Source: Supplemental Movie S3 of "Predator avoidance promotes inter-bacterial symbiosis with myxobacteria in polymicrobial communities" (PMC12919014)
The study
The authors isolated mixed swarms from rhizospheric soil that could not be purified to a single species, each holding one predatory myxobacterium and one Microvirga species. They sequenced the members and used time-lapse microscopy to score what happens when predator cells touch other bacteria.

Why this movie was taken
It is one of several predator and prey pairings. The consortium WIMLSP2 (Archangium, unlabelled long rods; Microvirga, unlabelled small rods) was mixed 1:1 by volume with a laboratory myxobacterium from outside the consortium, Myxococcus xanthus DK1622 expressing GFP (green). Green marks DK1622 cells only; all other cells appear dark on the grey transmitted-light background. The mixture was spotted on a TPM 1% agar pad with 2 mM CaCl2 and filmed after the spot dried, with a 60x objective, one frame every 20 s for 2 h. Single panel. Scale bar 10 µm. White arrowheads were added by the authors to mark events of interest.

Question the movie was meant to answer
What happens to Microvirga cells after contact with DK1622-GFP cells, and how often?

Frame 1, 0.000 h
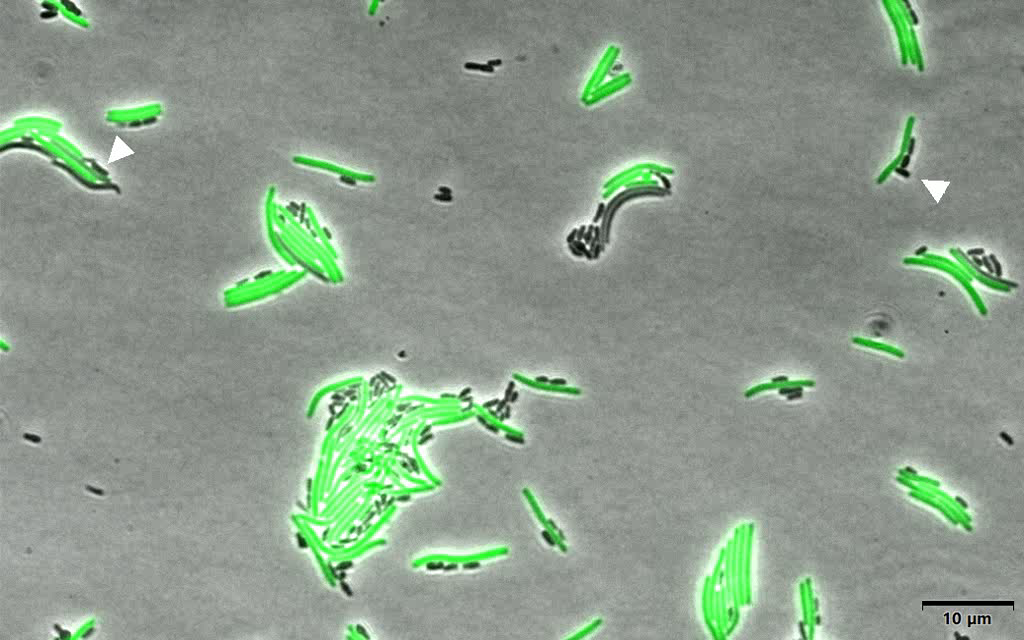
Two predators and one potential prey share a nutrient-poor agar surface. Myxococcus xanthus DK1622, identified by GFP, forms long flexible rods, mostly in side-by-side rafts plus one large group. The much rarer unlabelled long rods are Archangium, some lying directly against DK1622. The short dark rods are Microvirga, Archangium's consortium partner.

In other work, M. xanthus glides on surface adhesion complexes, pulls itself with type IV pili, and kills by touch: a Tad-like (Kil) machine and a needleless type III-like system assemble where it meets prey, which then lyses within minutes and is digested. The movie asks whether Microvirga, which lives alongside one myxobacterium, succumbs to a foreign one, and how often.

Contact is already widespread. Many Microvirga lie flush along DK1622 flanks or are trapped inside the large group, while a few small clusters sit apart as untouched comparisons. Those isolated cells are uniformly dark and sharply outlined, as are many touching DK1622 and most of a cluster beside Archangium. Some Microvirga around and within the DK1622 groups look paler, perhaps having lost cytoplasm before filming began, although bright halos from neighbouring cells could also lighten them. One frame cannot establish killing or movement; that requires following individual Microvirga from intact contact to any loss of density or shape.

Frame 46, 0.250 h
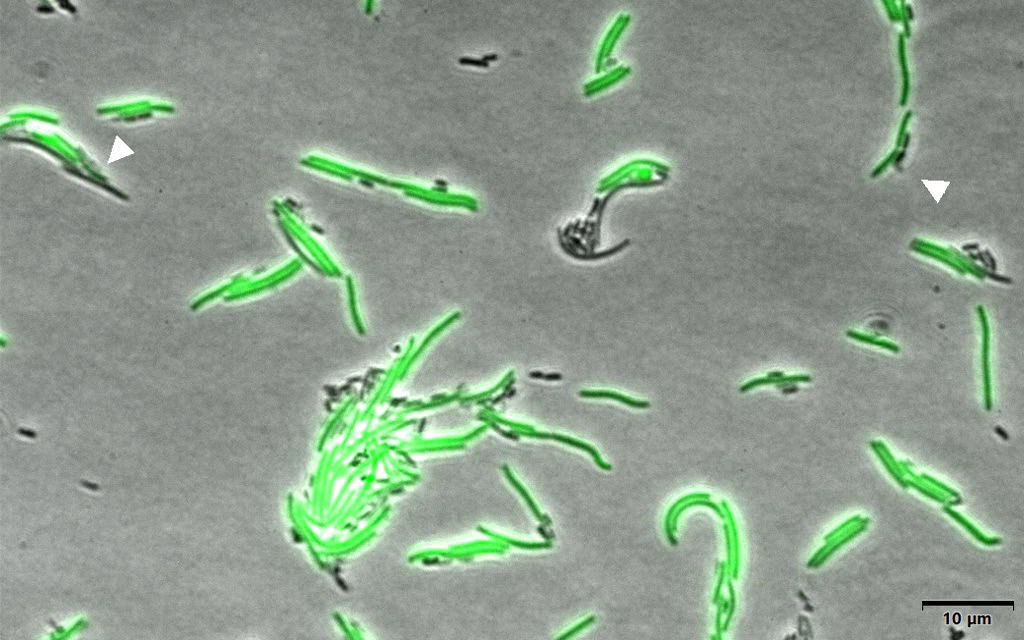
DK1622 kills Microvirga by touch within the first minutes, and unevenly. At the right arrowhead, three dark Microvirga lie along two DK1622 cells; the end cell, still dense at 0.056 h, turns grey in place by 0.067 h and leaves a faint curved outline. At the left arrowhead a Microvirga on a DK1622 flank does the same between about 0.10 and 0.13 h. Loss of density in place within a minute or two means the envelope has failed and cytoplasm has escaped. It fits the contact-dependent lysis known for E. coli, whose cell contents stay put for minutes and then vanish abruptly (PMC8460266). A long unlabelled rod, probably Archangium, also lies near the left arrowhead cell, so the culprit is clearer at the right one.

Touch alone does not guarantee lysis: the two other Microvirga at the right arrowhead stay dark, and a DK1622 cell beside the large group glides off after at least ten minutes leaving its two Microvirga dense.

DK1622 meanwhile forages. Its rafts shear into strands and the large group pushes out cell-thick spokes, consistent with adhesion-complex gliding and pilus pulling. By about 0.21 h one raft reaches an isolated Microvirga pair, a contact whose start is known. Archangium reverses and curls around its Microvirga cluster, most of which persists; untouched Microvirga elsewhere look unchanged.

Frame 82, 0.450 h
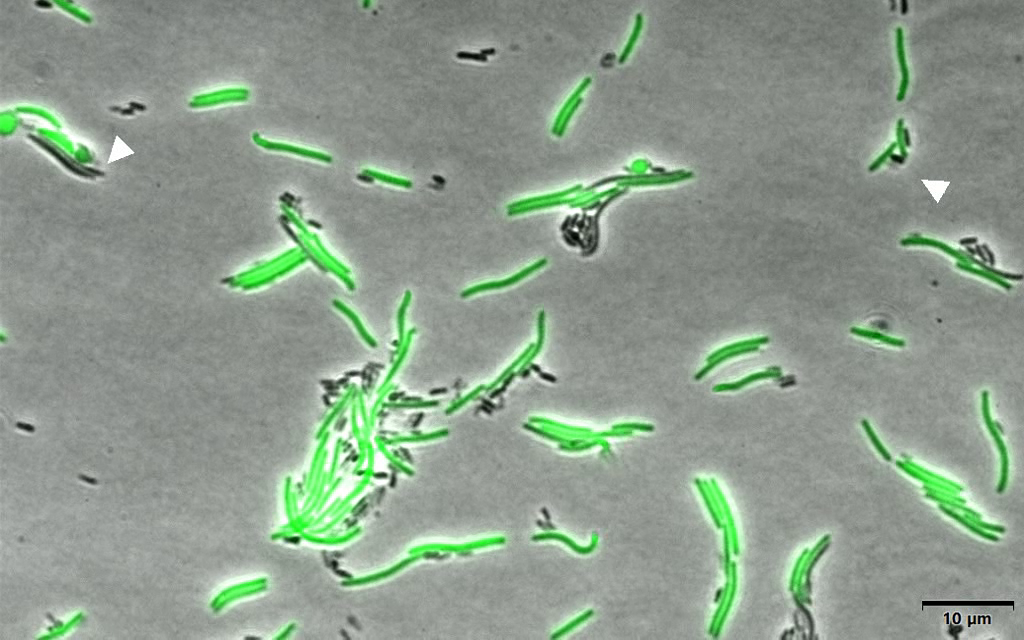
Both partners of these contacts now show casualties. In the isolated Microvirga pair that DK1622 reached at 0.21 h, the cell lying against the passing rods is still dense at 0.34 h but grey by 0.36 h, and it stays a pale outline when DK1622 glides away. This kill took about eight or nine minutes of repeated contact from a known start. Its neighbour, shielded behind it, stays dark.

DK1622 itself swells. At the left arrowhead a DK1622 cell rounds up between about 0.35 and 0.38 h, and a larger GFP-filled sphere sits at the field edge, both beside long unlabelled rods, probably Archangium. A similar body lay by the central Archangium from the start. Rods swelling into spheres that keep their GFP suggest a damaged wall with the membrane still sealed; myxospores normally take longer. Archangium is a candidate cause, but the authors' film of DK1622 with E. coli and no Archangium also contains such spheres, so stress or harm from siblings is possible.

Other Microvirga survive contact: two of three cells carried on a raft above the left arrowhead are dark when it leaves at about 0.42 h, after some 25 minutes.

The large group thins, exposing dark and pale Microvirga, while Archangium leaves its cluster to glide among newly arrived DK1622, then returns.

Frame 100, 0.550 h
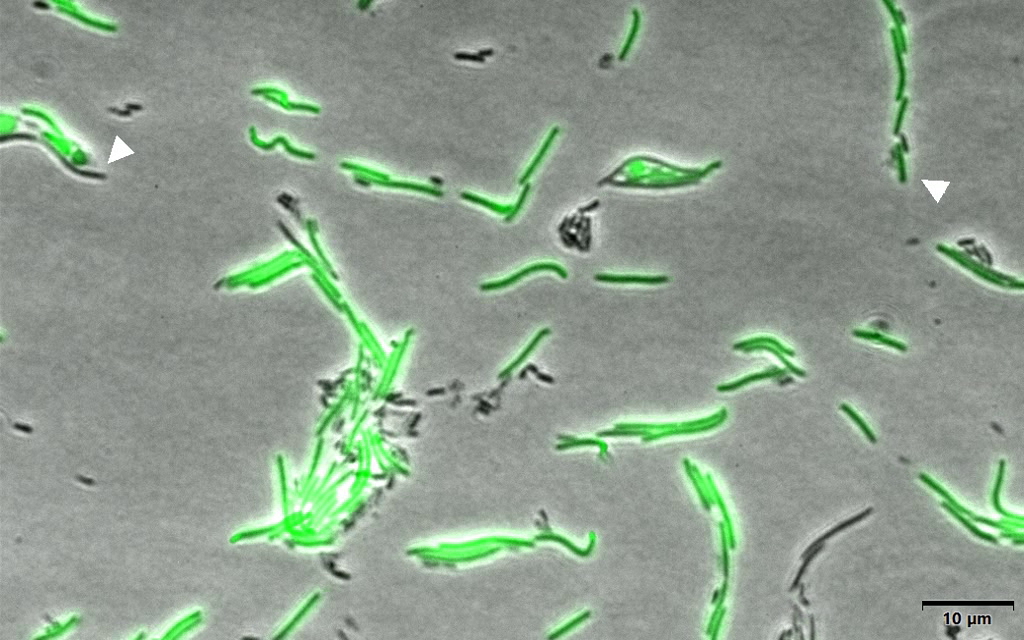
DK1622 lyses two more Microvirga in place. In the row of cells left beside the old group, a Microvirga flush against a DK1622 rod is dense at 0.48 h and only a thin grey outline by 0.50 h, while cells touching it stay dark, so predator halo or focus cannot explain the loss. At the right arrowhead, where one cell has already burst, a second fades between about 0.48 and 0.52 h as two DK1622 cells pivot around it; the third remains dense. Each loss is brief, but the wait before it ranges from minutes to nearly half an hour, so killing may need a particular contact site or repeated tries.

Archangium turns on DK1622. Beside the central cluster it draws its trailing end off its Microvirga partners and, from about 0.50 h, long unlabelled rods close over the round GFP-filled body and neighbouring DK1622. Wrapping may prolong contact or confine released nutrients. Just before, one Archangium's tip rested against the end of a DK1622 strand beyond the cluster, then pulled away; those DK1622 cells are still rods. At the left arrowhead the swollen bodies keep their GFP beside an Archangium flank.

The small Microvirga cluster Archangium left keeps its density, and a formerly isolated Microvirga reached by DK1622 around 0.5 h stays dark, though only minutes have passed.

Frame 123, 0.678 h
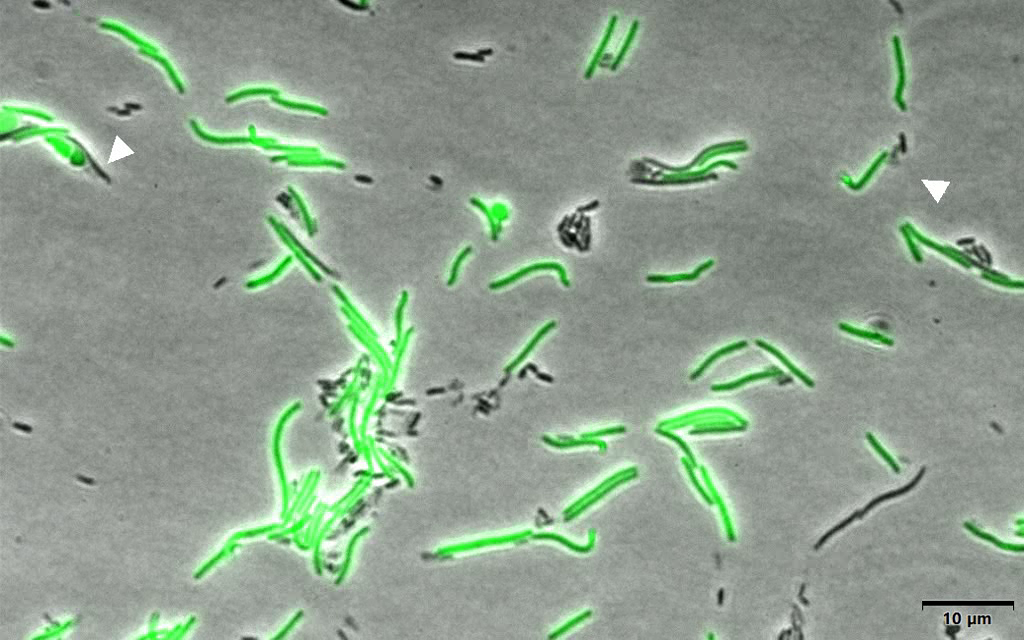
A swollen DK1622 cell now bursts beside Archangium. In the pocket next to the central Microvirga cluster, the round GFP-filled body is still bright at 0.66 h, but by 0.68 h only a grey, granular ball lies there between the long unlabelled rods. Losing GFP in place within a minute fits envelope rupture, since a rounded cell could hardly glide away; the neighbouring DK1622 rods stay bright. At the left arrowhead the swollen bodies still hold GFP, so the delay before bursting varies.

Another DK1622 cell, at the bent junction nearby, bulges from about 0.57 h and is a sphere by 0.62 h. No Archangium touches it then, but an Archangium tip had rested against this strand about four minutes earlier, so delayed damage is plausible. Envelope stress or sibling killing remains possible.

DK1622's kills stay visible. As its cells slide away at the right arrowhead, they uncover one dense Microvirga beside two grey remnants. Along the lower raft, Microvirga that were dense under the same DK1622 flank for the first 20 minutes have become grey by about 0.57 h and are still attached, a slower or less sharply timed loss. Elsewhere retreating strands leave dark, intact cells, so some Microvirga escape or withstand the contact.

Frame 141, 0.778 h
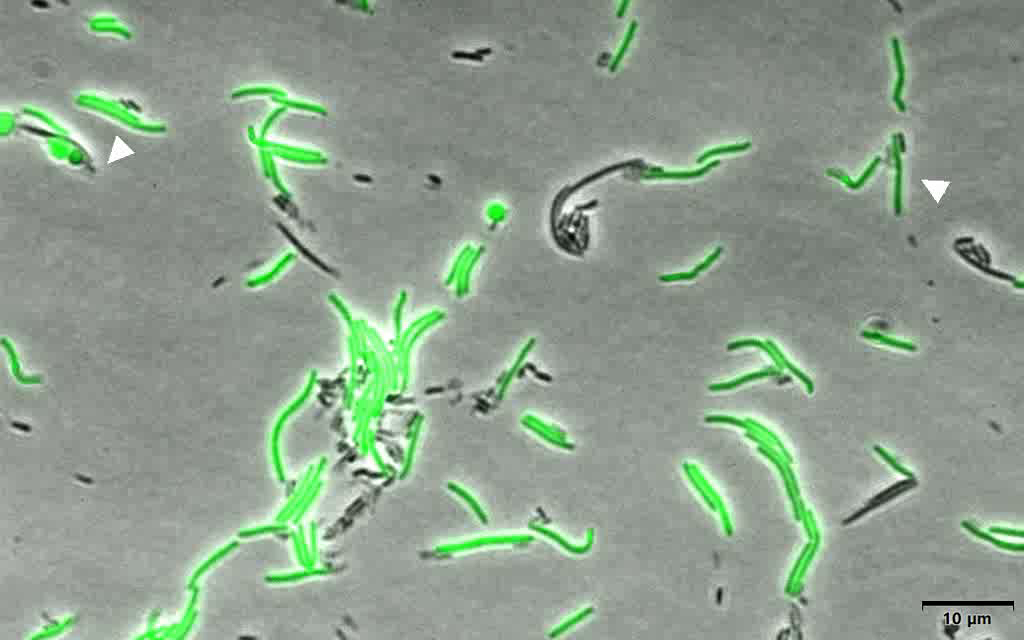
DK1622's rounded bodies look like damaged cells that can no longer move. The one that ballooned at the bent junction still holds its GFP but stays put, while siblings brush against it and glide away, leaving it alone by 0.78 h. With no Archangium touching it now, delayed injury, sibling damage or envelope stress all remain possible.

Archangium has uncurled from the pocket where DK1622 lysed, stretching back from about 0.69 h until it wraps one side of its Microvirga cluster. No GFP-filled sphere reappears as the pocket opens, only a grey ball, supporting rupture rather than concealment, although the two adjoining DK1622 cells remain rods. Toward the lower right, an Archangium strand folds into a side-by-side pair whose end now meets another intact DK1622 rod.

Microvirga shows no new loss caught in the act, but its toll is clearer. Above the old group, DK1622 slides off a short string of Microvirga and leaves pale outlines next to dense neighbours; some of these cells were dense at about 0.45 h, before DK1622 covered them. Others hold: one DK1622 cell passes between two isolated Microvirga, which stay dark, and the retreating large group exposes mostly dark cells among some pale ones. DK1622 has newly reached Microvirga near both arrowheads, too recently to judge.

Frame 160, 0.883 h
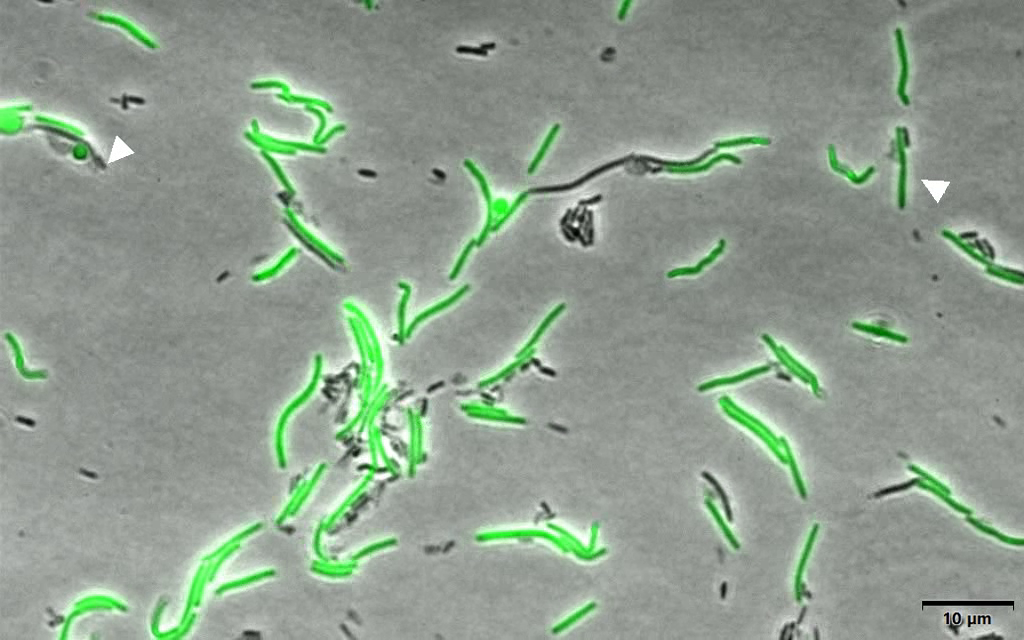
Another swollen DK1622 cell ruptures, again beside Archangium. At the left arrowhead, the larger swollen cell beside the probable Archangium flank still holds GFP at 0.79 h, but by about 0.81 h a grey, faintly outlined remnant lies in its place. Loss within about a minute fits sudden envelope failure after a long spheroplast stage. Its smaller rounded neighbour and another at the field edge keep their GFP.

Centrally, Archangium slides off its Microvirga cluster, then reverses and stretches away until its end meets DK1622 beside the earlier ballooned cell. That cell still holds GFP; this contact comes after its swelling and cannot have caused it. Other DK1622 cells touched by Archangium remain rods, so injury is selective or slow.

Microvirga's losses and survivors sit side by side. As DK1622 glides off, Microvirga it had carried along the lower raft are left behind grey, with no predator beside them, so their pallor is lost contents rather than halo. Near the left arrowhead two cells stay dense after DK1622 departs, as does the cluster Archangium abandoned; the shrinking large group exposes a mixture of dark and pale cells.

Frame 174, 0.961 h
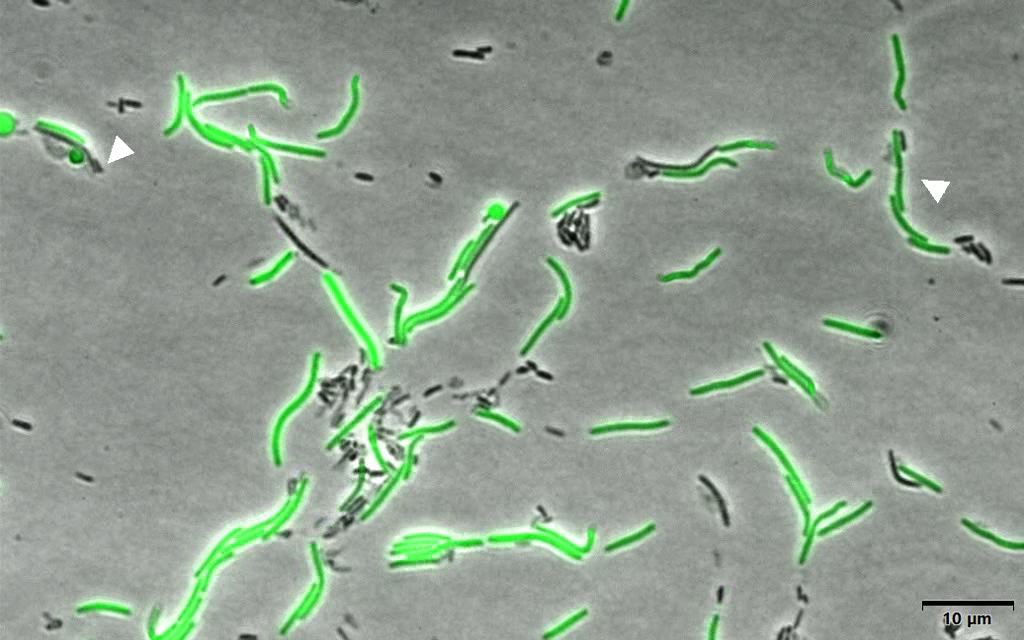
Archangium roams away from its partners and along living DK1622. The central Archangium breaks away from the long rod it lay end to end with and, between about 0.93 and 0.95 h, glides flush along the strand beside the ballooned cell. That cell still holds its GFP, as do the remaining rounded bodies near the left arrowhead, so there is no new rupture. Three other contacts have ended without visible damage: DK1622 cells glide off Archangium flanks still rod-shaped, one apparently into the bright raft. Delayed injury cannot be excluded.

With Archangium gone, a DK1622 rod slides onto the abandoned Microvirga cluster by about 0.95 h. Those cells stay dark, but the contact is only a minute or so old.

DK1622's large group largely dissolves into side-by-side rafts that glide off together, leaving many Microvirga behind. Dark rods lie among pale outlines, so the pallor is not just predator halo. Some of it was there at the outset, but cells at the edge of this patch lost their density during the film, so DK1622 probably killed part of it. Near the right arrowhead, DK1622 glides off another Microvirga cluster whose cells are still mostly dark; Archangium has touched them too.

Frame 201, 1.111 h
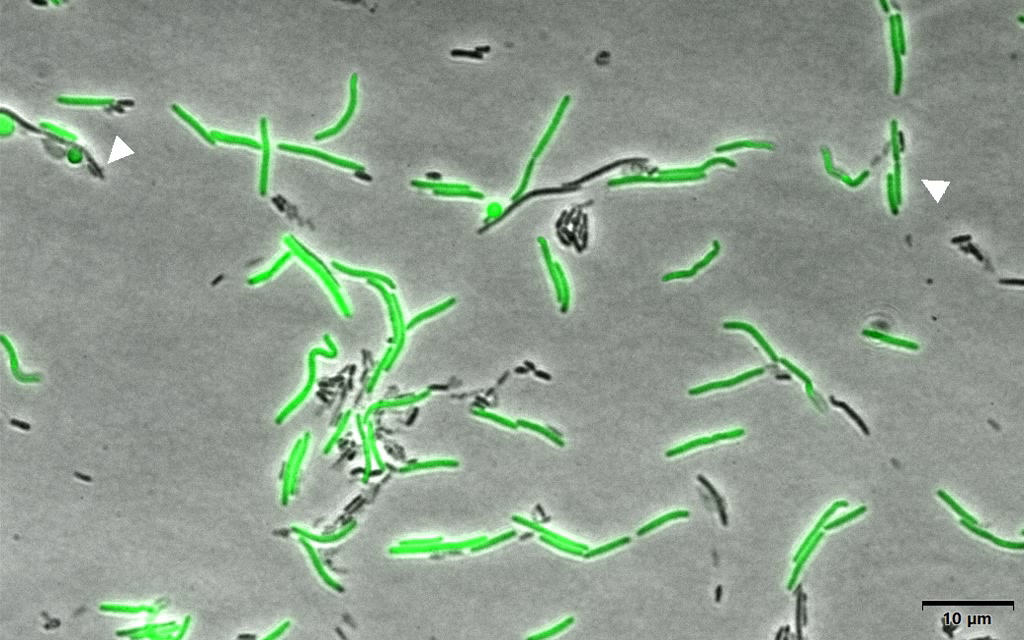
Archangium roams rather than holding on to DK1622. The central Archangium slides off the DK1622 strand by about 1.01 h, joins the long unlabelled rod beyond its old Microvirga cluster, then reverses and touches the ballooned cell again by 1.11 h. The DK1622 cells it left glide off still rod-shaped, and the ballooned cell keeps its GFP throughout. Near the left arrowhead, another long rod, probably Archangium, glides in against the rounded cell at the field edge; none of the remaining swollen cells has ruptured. Contact therefore probably injures only some DK1622, and swollen cells can survive repeated touching.

Some Microvirga withstand DK1622: it stays on the abandoned cluster until roughly 1.06 h, about six minutes, then leaves it dark. Two isolated Microvirga also stay dark as a DK1622 raft passes. DK1622 repeatedly re-enters the old group's Microvirga patch, whose mixture of dark and pale cells shows no obvious new lysis. In the cluster below the right arrowhead, however, a grey remnant now trails from the dense cells; both DK1622 and Archangium have lain against it, so its killer is unclear.

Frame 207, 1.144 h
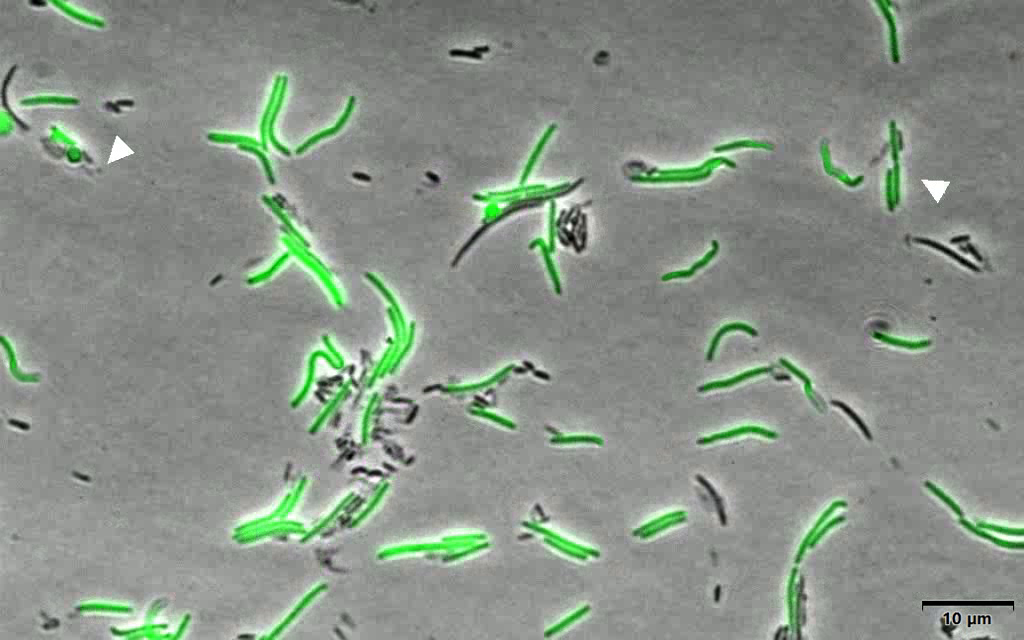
Archangium again glides past its targets instead of holding them. At the left arrowhead, the long rod backs away until it bends around the rounded cell at the field edge, leaving a smaller rounded DK1622 cell that keeps its GFP beside the grey remnant. Centrally, the long rods draw off a DK1622 raft and slide together next to the ballooned cell, where two intact DK1622 rods join them by about 1.13 h. Nothing bursts, so injured cells evidently outlast repeated contact.

DK1622 keeps reversing and leaving Microvirga unharmed. Two single cells at raft tips and a pair near the left arrowhead stay dark and sharply outlined once released, and one DK1622 rod slides back along the abandoned central cluster without visible loss of density. DK1622 also newly flanks a row of Microvirga below the old group, too recently to judge.

Toward the right edge, another long unlabelled rod, probably Archangium, moves about a cell length to lie beside a Microvirga cluster. Those cells stay dark, though this contact is under two minutes old.

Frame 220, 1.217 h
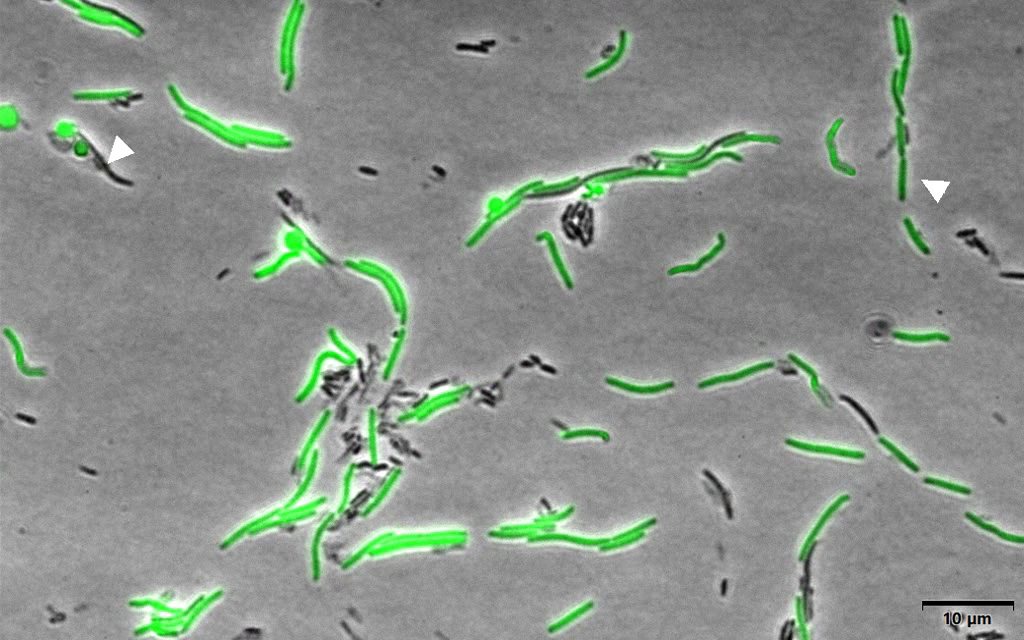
DK1622 is taking new damage, some of it fast. In the short raft above the old group, rod-shaped at 1.167 h, a GFP-filled sphere forms within one 20 s frame and the straight flank beside it disappears. Rounding that quickly suggests sudden wall failure with the membrane still sealed. A long unlabelled rod, probably Archangium, lies along this raft as it happens, and thin grey filaments extend past the raft's end, so contact injury is plausible though not proven. Centrally, as Archangium and DK1622 glide into one long strand, an irregular GFP-bright body appears by about 1.18 h beside the strand and Microvirga cluster. The older ballooned cell keeps its GFP.

At the left arrowhead, Archangium leaves the field-edge sphere and slides along the other swollen cells; none bursts.

Microvirga here shows no new loss: the central cluster stays dark, as do cells released by retreating DK1622, and the dense cells of the right-hand cluster persist after Archangium leaves.

